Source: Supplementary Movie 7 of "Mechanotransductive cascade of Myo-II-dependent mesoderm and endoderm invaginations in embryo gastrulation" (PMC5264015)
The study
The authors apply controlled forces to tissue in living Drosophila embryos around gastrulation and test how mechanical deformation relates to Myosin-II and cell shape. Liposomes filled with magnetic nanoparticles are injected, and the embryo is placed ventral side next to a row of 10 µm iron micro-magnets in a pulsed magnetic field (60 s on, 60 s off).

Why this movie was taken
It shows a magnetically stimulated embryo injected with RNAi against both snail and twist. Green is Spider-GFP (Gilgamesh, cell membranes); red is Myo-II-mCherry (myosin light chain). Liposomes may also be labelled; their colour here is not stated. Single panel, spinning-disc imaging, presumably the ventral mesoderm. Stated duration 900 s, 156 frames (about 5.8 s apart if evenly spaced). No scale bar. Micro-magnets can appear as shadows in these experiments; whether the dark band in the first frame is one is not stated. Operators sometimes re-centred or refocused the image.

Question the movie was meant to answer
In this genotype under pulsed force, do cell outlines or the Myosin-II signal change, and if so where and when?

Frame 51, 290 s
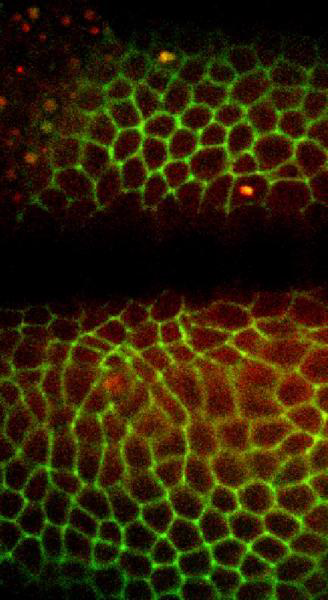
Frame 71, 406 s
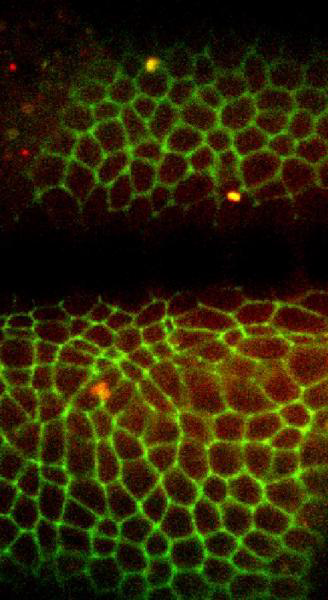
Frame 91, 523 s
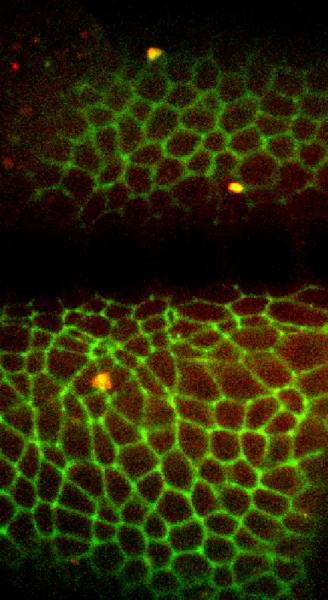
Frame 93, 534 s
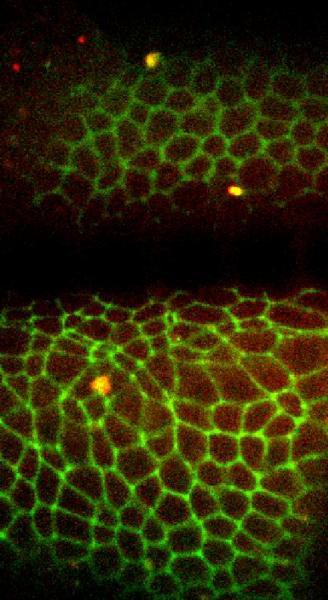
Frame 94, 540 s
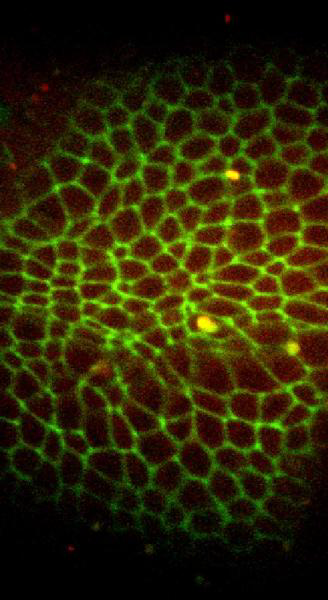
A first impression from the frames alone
Flank cells stretch toward the midline beside small apices elongated along it, which looks more like a pull from the midline than a push from the flanks. Frames: once visible, the midline holds small apices, many long along the midline, with tiny ones scattered among larger ones. Several neighbouring cells on the dented flank are large and elongated toward the midline (290-406 s and 563-900 s). Knowledge: constricting mesoderm leaves apices elongated along the anterior-posterior axis and stretches lateral cells toward the ventral midline; weak Fog or Concertina signalling gives patchy constriction. Inference: a sheet pushed from its sides should shorten flank cells across the midline, not lengthen them. This weakens my passive-packing reading and raises incomplete knockdown, or contraction completed earlier under the shadow. Oblique optical cutting through the dent could also lengthen cells.

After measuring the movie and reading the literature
Narrowed midline cells, but no proven midline pull
In one fly embryo treated to reduce two genes needed for tissue folding, midline cells are small and drawn out along the body, but only about a quarter of the cells on one side are stretched toward them and this does not increase, so the movie cannot say whether the midline pulls.

The force direction, the true tilt of the tissue and the onset of the shape change cannot be tested here: there are no cuts or stacks, and the magnet shadow hid the midline until about 290 s. What follows concerns shapes in one embryo.

Once exposed, the ventral midline carries a band of small apices drawn out along the inferred anterior-posterior axis. Tracked cells average a log width ratio (across over along the midline) of -0.37 to -0.46 (n=27 and 29), with band areas of about 350-440 pixels against roughly 560-830 around it. Wild-type Movie 4 shows similar values in mid-constriction (-0.38, n=64); the one unstimulated sna twi movie opened has no such band.

The flank stretch is much weaker. About 9 of 28 lower-flank cells are tall at frame 114, against 4 of 25 on the upper flank; the two flanks differ at p<0.05 in only 2 of 7 frames. All of it lies in the left half, near the dent; the right half and the cells immediately beside the band are not stretched. Tall cells are present before the band is exposed. Lower-flank cells keep their shape through two field changes (r 0.89 and 0.96), although four upper-flank tall cells did not, so oblique cutting remains open.

A pull or a push? Small AP-elongated apices suggest shortening across the midline. But the band barely shrinks after exposure (area ratio 0.87, then 0.97), flank elongation does not grow, and the upper flank becomes slightly shorter across the midline. One-sided stretch does not refute a pull either, since constricting wild-type Movie 4 shows no stretch in its visible flank at that stage. Myosin cannot decide: its ratio shows no clear midline excess, did not clearly detect wild-type constriction, and may contain bleed-through.

Incomplete knockdown is a documented possibility: the paper's westerns leave 66% Snail and 64% Twist, and PMC11081494, the nearest paper opened, notes that twist mutants keep some contractility whereas twist snail mutants keep none. Yet 6 of 6 unstimulated double-RNAi embryos are reported without constriction, so the pulses may have contributed by a cell response or by direct compression. Persistence for 360 s after the shadow disappears disfavours purely elastic compression only.

Supplementary Fig. 6b appears to show this embryo and calls it 'cell deformation' without Myosin accumulation or invagination. Movie 8 is the same recording. What is left as new is a measured description of one embryo. Deciding it needs stacks from before stimulation in verified nulls and double-RNAi siblings, with and without pulses, plus cuts along and across the midline.

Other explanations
(1) Oblique optical cutting in the dent makes left-flank cells tall: p about 0.4 for the flank part. For: local, beside the dent, some cells dim; upper tall cells (n=4) did change at the frame 112-114 jump. Against: lower-flank cells kept shape through two field changes, neither a calibrated tilt change. Slicing columns tilted about AP would lengthen, not shorten, them across the midline, so it does not explain the band; apical foreshortening could. (2) Direct DV compression by magnets, which the paper says its forces produce: p about 0.2. For: direction, place, band absent in Movie 2. Against: no relaxation in 360 s after the shadow disappears; plastic set possible. (3) Push from the flanks: p about 0.15. Against: lower flank not shortened across the midline. For: upper flank is, mildly, and increasingly (y 190-250, -0.09 to -0.16, n=23, p 0.010). (4) Germ-band or posterior traction along AP: p about 0.1; much of the field is slightly negative, but the band is sharp. (5) Pre-existing wound or fold: p about 0.1; tall cells and dent exist at frame 1. Rivals can coexist.

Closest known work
Nearest opened: PMC11081494 (passages): WT ventral mesoderm contracts mostly in DV and stretches lateral mesoderm along DV; twist mutants keep some contractility, snail or twist snail mutants none. Same shape logic; differs in using mutants, not RNAi, and no magnetic force. PMC5264015 (source, opened): same embryo pictured, unspecified 'cell deformation'. PMC8284804, PMC3774731 and PMC9081377 (search abstracts only): constriction chains, furrow model, lateral ectoderm. Left as new: only a measured description of the midline band in one stimulated sna twi RNAi embryo.

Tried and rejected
Red/green parallax for tilt: channels register within about 1 px almost everywhere, so no tilt information, and bleed-through stays open. Movie 8 as repeat: same recording. Growing flank stretch after exposure: not found. Myosin ratio: no clear midline excess, but it does not rise clearly in constricting WT Movie 4 either (0.59-0.79), so its null does not count. One-sided stretch as evidence against a pull: weakened, because WT Movie 4 shows no visible flank stretch in mid-constriction. Movie 6 is a rough control only; its tall profiles include side-cut cells.

